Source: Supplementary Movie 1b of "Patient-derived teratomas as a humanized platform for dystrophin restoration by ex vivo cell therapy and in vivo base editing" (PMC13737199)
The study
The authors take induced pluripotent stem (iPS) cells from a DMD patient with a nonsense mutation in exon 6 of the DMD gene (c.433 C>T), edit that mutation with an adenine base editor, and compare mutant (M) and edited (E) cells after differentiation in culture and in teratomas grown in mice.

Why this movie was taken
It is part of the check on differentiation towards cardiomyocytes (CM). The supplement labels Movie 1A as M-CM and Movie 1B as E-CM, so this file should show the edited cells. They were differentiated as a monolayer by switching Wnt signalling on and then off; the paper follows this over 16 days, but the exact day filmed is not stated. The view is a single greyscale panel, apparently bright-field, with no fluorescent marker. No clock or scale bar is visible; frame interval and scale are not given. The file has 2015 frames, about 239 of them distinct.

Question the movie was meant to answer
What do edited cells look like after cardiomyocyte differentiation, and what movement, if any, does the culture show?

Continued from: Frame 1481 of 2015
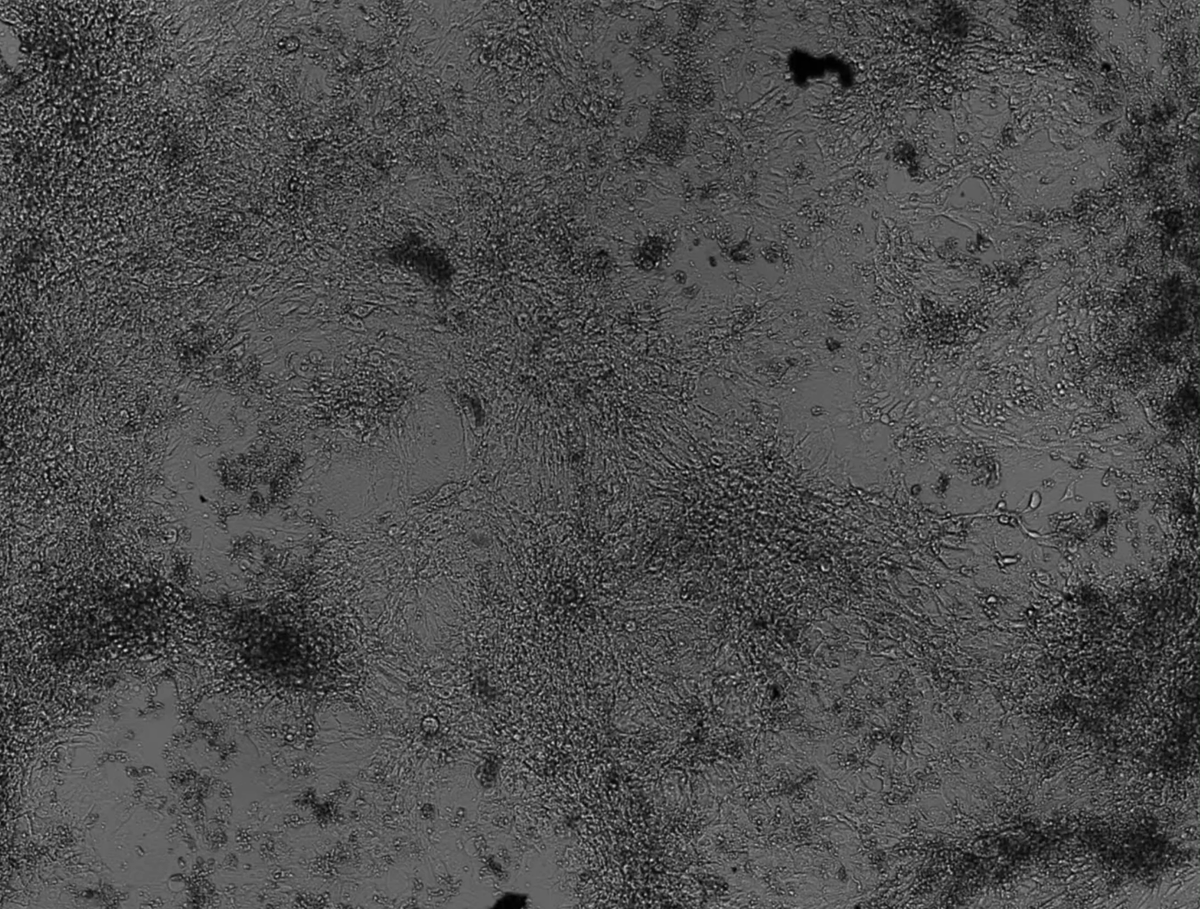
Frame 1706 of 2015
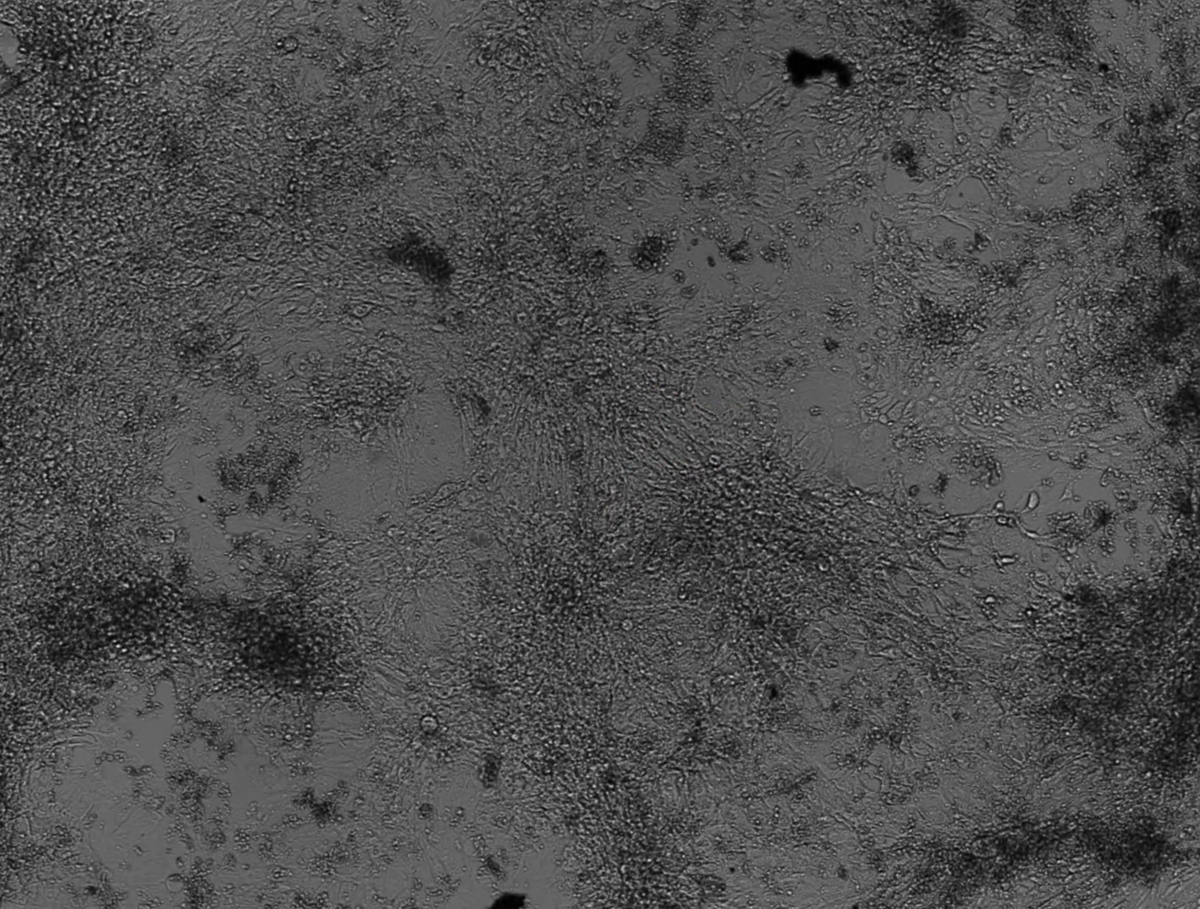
The edited tissue beats twice during this long rest (about frames 1557–1589 and 1681–1705). Nodes, fan and bank are in view together and all contract in the same beat: cells below the darker node are pulled about 8 µm toward it, elongated cells on the sparse side of the fan move 4–5 µm into it, and the edge of the thick bank draws in by about 4 µm. The crowded patch beside the torn gap, now at the edge of the view, moves most. Between beats everything returns to its place.

The nodes and crowded patch move slightly before the bank, which is still at rest when they have begun to shorten, so excitation probably sweeps across the field from that side, although the image rate is too low to measure its speed. The refractile cells with branching processes shift by less than 2 µm and keep their shape, so they are probably attached, non-contracting cells tugged by their neighbours. By the end, clumps and cells far apart have also shifted together by a tiny amount, which fits slight stage movement.

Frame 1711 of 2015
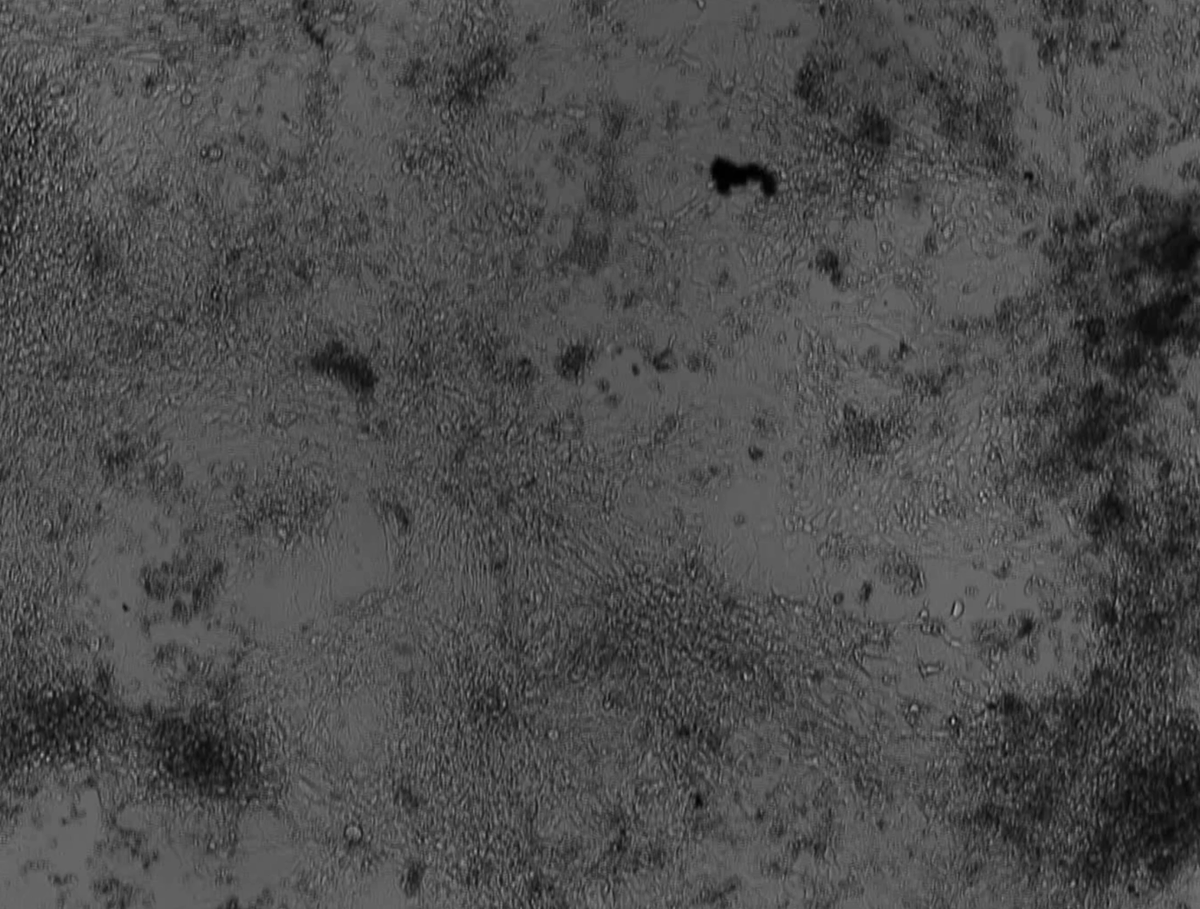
The edited tissue has just relaxed from a beat and is now carried diagonally as a whole. The paired nodes, the fan, the very dark clump and the branching refractile cells, which lie far apart, all travel by nearly the same amount and keep their spacing. This is stage movement; in the beats seen before, the nodes and fan drew in their near neighbours while other tissue stayed still. The fine grain at the end is motion blur, so any last trace of relaxation is hidden.

The move brings in more of the thick bank beyond the fan, where separate, very dark masses now appear along its far side. Cells there are probably piled several layers deep, by local growth or by being drawn together under tension, although dead cells could add to the darkness. The near edge of the bank contracts with each beat, so it is worth seeing whether these masses do too once the dish rests.

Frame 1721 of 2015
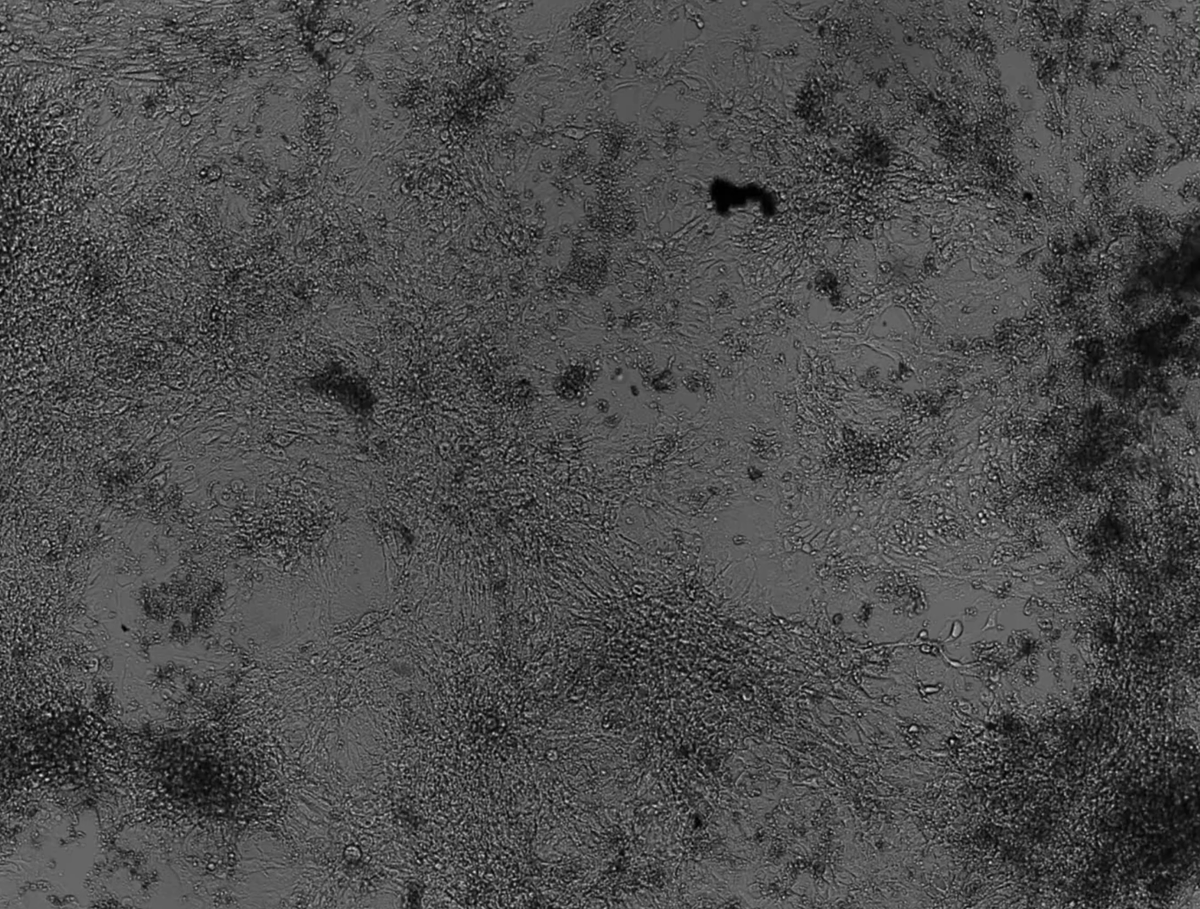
The edited tissue shows no contraction here. The fan, the paired nodes, the very dark clump and the refractile cells all travel the same way by nearly the same small amount and keep their spacing, so this is the end of the stage move. Motion blur covers the start and only the last views are sharp, too few to test for beating.

With the blur gone, the sparse zone between the fan and the thick bank proves to be bridged by thin, flat cells. Some bound small openings with smooth, concave edges, the shape expected where cell-generated tension pulls between fixed attachments. The refractile cells still extend fine processes toward one another, again fitting living, attached cells.

The bank's dark masses break up into small, crowded cells at their margins but stay soft-edged inside, which supports multilayering above the focal plane. The very dark clump remains opaque with no cells resolved, so it is more probably compact dead material or debris than tissue.

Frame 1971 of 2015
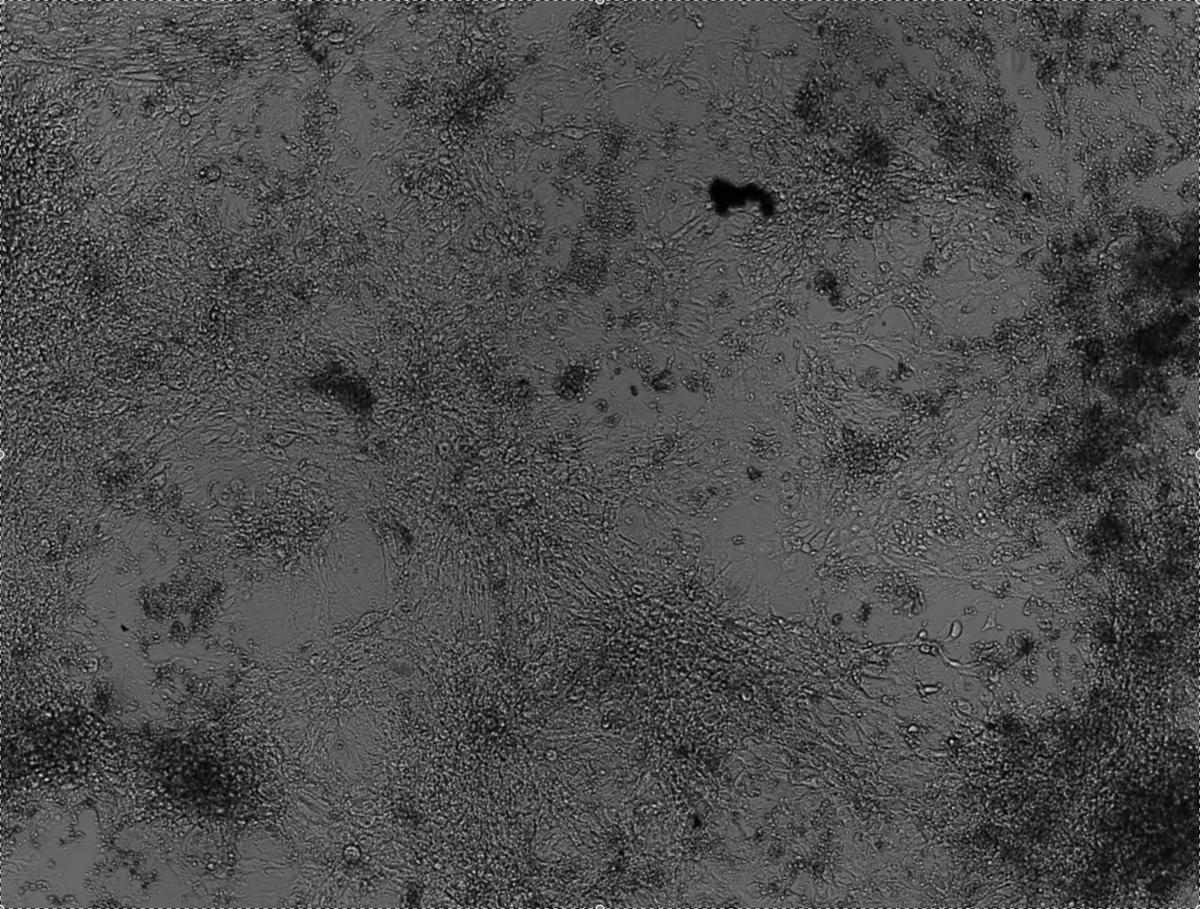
The edited tissue beats twice in this long rest (about frames 1809–1837 and 1933–1957), and the thick bank beats with it. Its crowded upper and lower parts are drawn toward each other by 7–8 µm and then released, and its soft-edged dark masses shift by about 3 µm. The nodes, the fan and the crowded patch beside the torn gap contract in the same beats. As the first beat starts, the patch and the cells below the darker node have already moved about 4 µm while the bank is still at rest, so excitation probably reaches the bank last.

The thin cells bridging the sparse zone keep their concave-edged openings and move by less than 1 µm, and the refractile cells by less than 2 µm, so both are probably non-contracting cells held firmly by the dish. The bank is therefore linked in rhythm, perhaps through coupled cells elsewhere, without pulling much on these bridges. A faint, out-of-focus shadow beside one opening drifts independently, first quickly and then slowly, and is probably loose material settling after the stage move; a few others shift too.

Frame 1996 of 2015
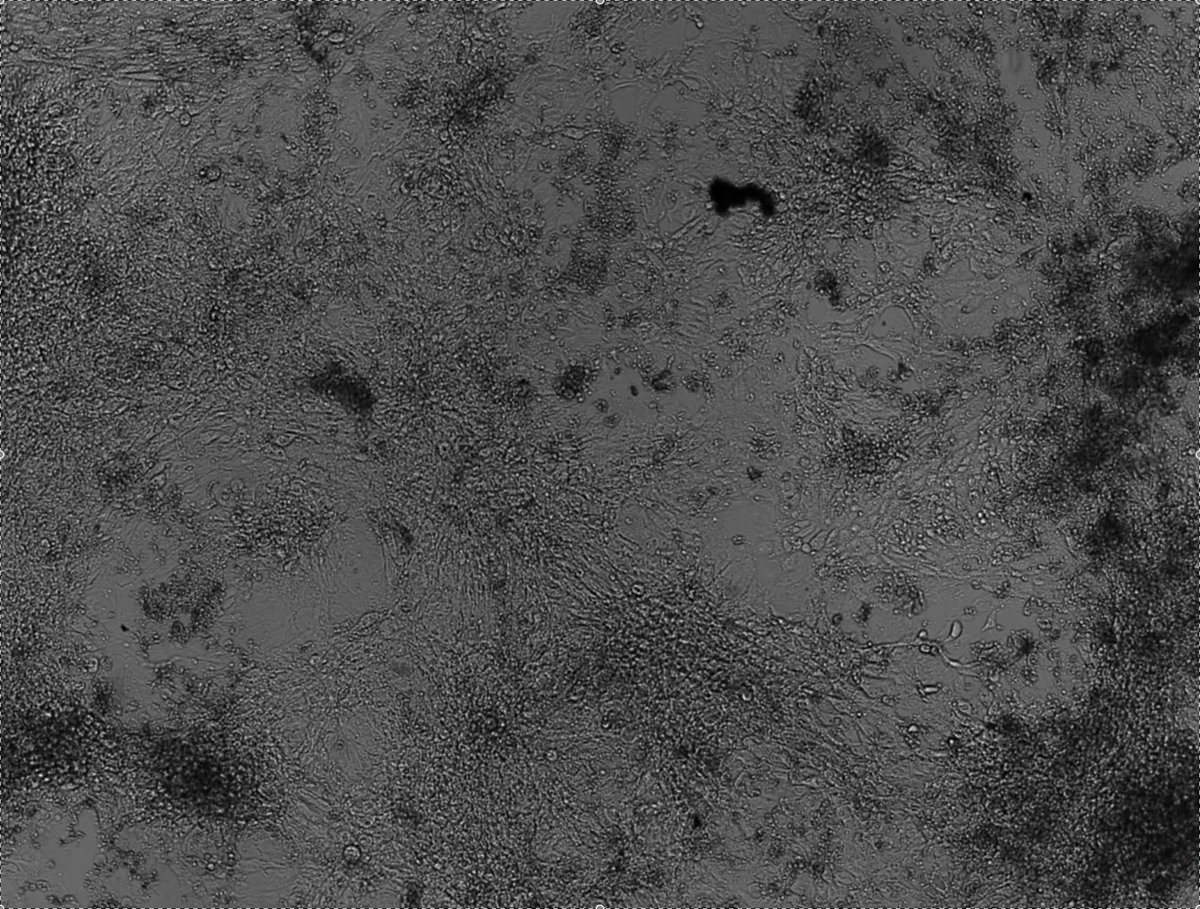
The edited tissue is in the relaxed phase between beats and does not visibly change. Around the sparse area above the paired nodes, elongated cells curve along the rim and thin, parallel strands cross part of the pale patch, and all of them hold their positions. The clumped cells inside it, the fan and the thick bank also stay in register.

This rest is expected: the last contraction ended near frame 1957, and with beats starting about every 120 frames the next is not due within this interval. Everything that moved in that beat is back at its starting place, so relaxation is complete and each cycle leaves no measurable residual shortening. Between beats, spontaneously active cardiomyocytes depolarise slowly until they reach threshold again, and other cells wait for the spreading impulse; bright-field images cannot show this. The regular rhythm shows contractile differentiation, but says nothing by itself about whether dystrophin was restored.

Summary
Edited DMD-patient cells, taken through Wnt activation and then inhibition, form an uneven tissue of thick cords, dense nodes, a fan and a thick bank, joined by thinner sheets and sparse zones, and this tissue beats. With no clock, frame numbers serve as times. Whenever the stage rests long enough, crowded regions shorten and recoil: from about frames 213, 329, 453 and 573, then 949, 1069, 1189, 1309, 1557, 1681, 1809 and 1933, with parts of others caught between or just before stage moves near 700, 830 and 1433. Beats start 116–132 frames apart (mean about 123) and last about 30, a quarter of the cycle. The crowded patch beside the torn gap pulls in by about 10–12 µm, tissue around the nodes, fan and bank by about 4–8 µm, and the thin sheet beyond the gap not at all. Stage moves (frames 45–117, 145–177, around 661–1029, 1365–1405, 1441–1481 and 1713–1721) carry the whole culture together instead. Between beats the layout is stable; only loose, out-of-focus material drifts.

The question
The movie answers it. Edited cells form a heterogeneous, partly multilayered culture, and it shows spontaneous, rhythmic, coordinated contraction over a field of about 2 mm, best seen at 205–241, 445–485, 1061–1093 and 1805–1837. Local convergence, full return and motionless neighbouring sheet separate this from stage movement. It is strong functional evidence for coupled cardiomyocytes, although there is no marker. It does not show dystrophin rescue, because dystrophin is not needed for beating: the mutant culture (Movie 1A) beats too, with local displacements of similar size. Absolute rate is unknown without the frame interval.

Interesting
First, the edited culture may beat faster. Mutant beats start about 273–350 file frames apart where they can be timed, against about 123 here, and both files show a new image about every 7–8 frames. Slower spontaneous firing has been reported in DMD iPSC-derived cardiomyocytes than in controls (about 18–22 against 47 beats per minute; PMC6378185). One dish of each, filmed at unstated playback speed, day and temperature, makes this low confidence; matched, clocked recordings of several differentiations would test it.

Second, contraction seems to travel: the patch and nodes begin slightly before the bank (frames 1809 and 1933), by no more than about one new image. A pacemaker near the cord with conduction through gap junctions is likely (moderate confidence). Fast calcium imaging and a gap-junction blocker would test this.

Third, each beat loads its surroundings unevenly: the near rim of the torn gap is dragged 7–9 µm and the far rim about 1 µm, while flat bridging cells and refractile, branching cells hardly move. These are probably non-muscle cells anchored to the dish (identity uncertain). Troponin T, vimentin and βIII-tubulin staining after filming would map who pulls and who is pulled; whether beating opened or maintains the gap was not filmed.

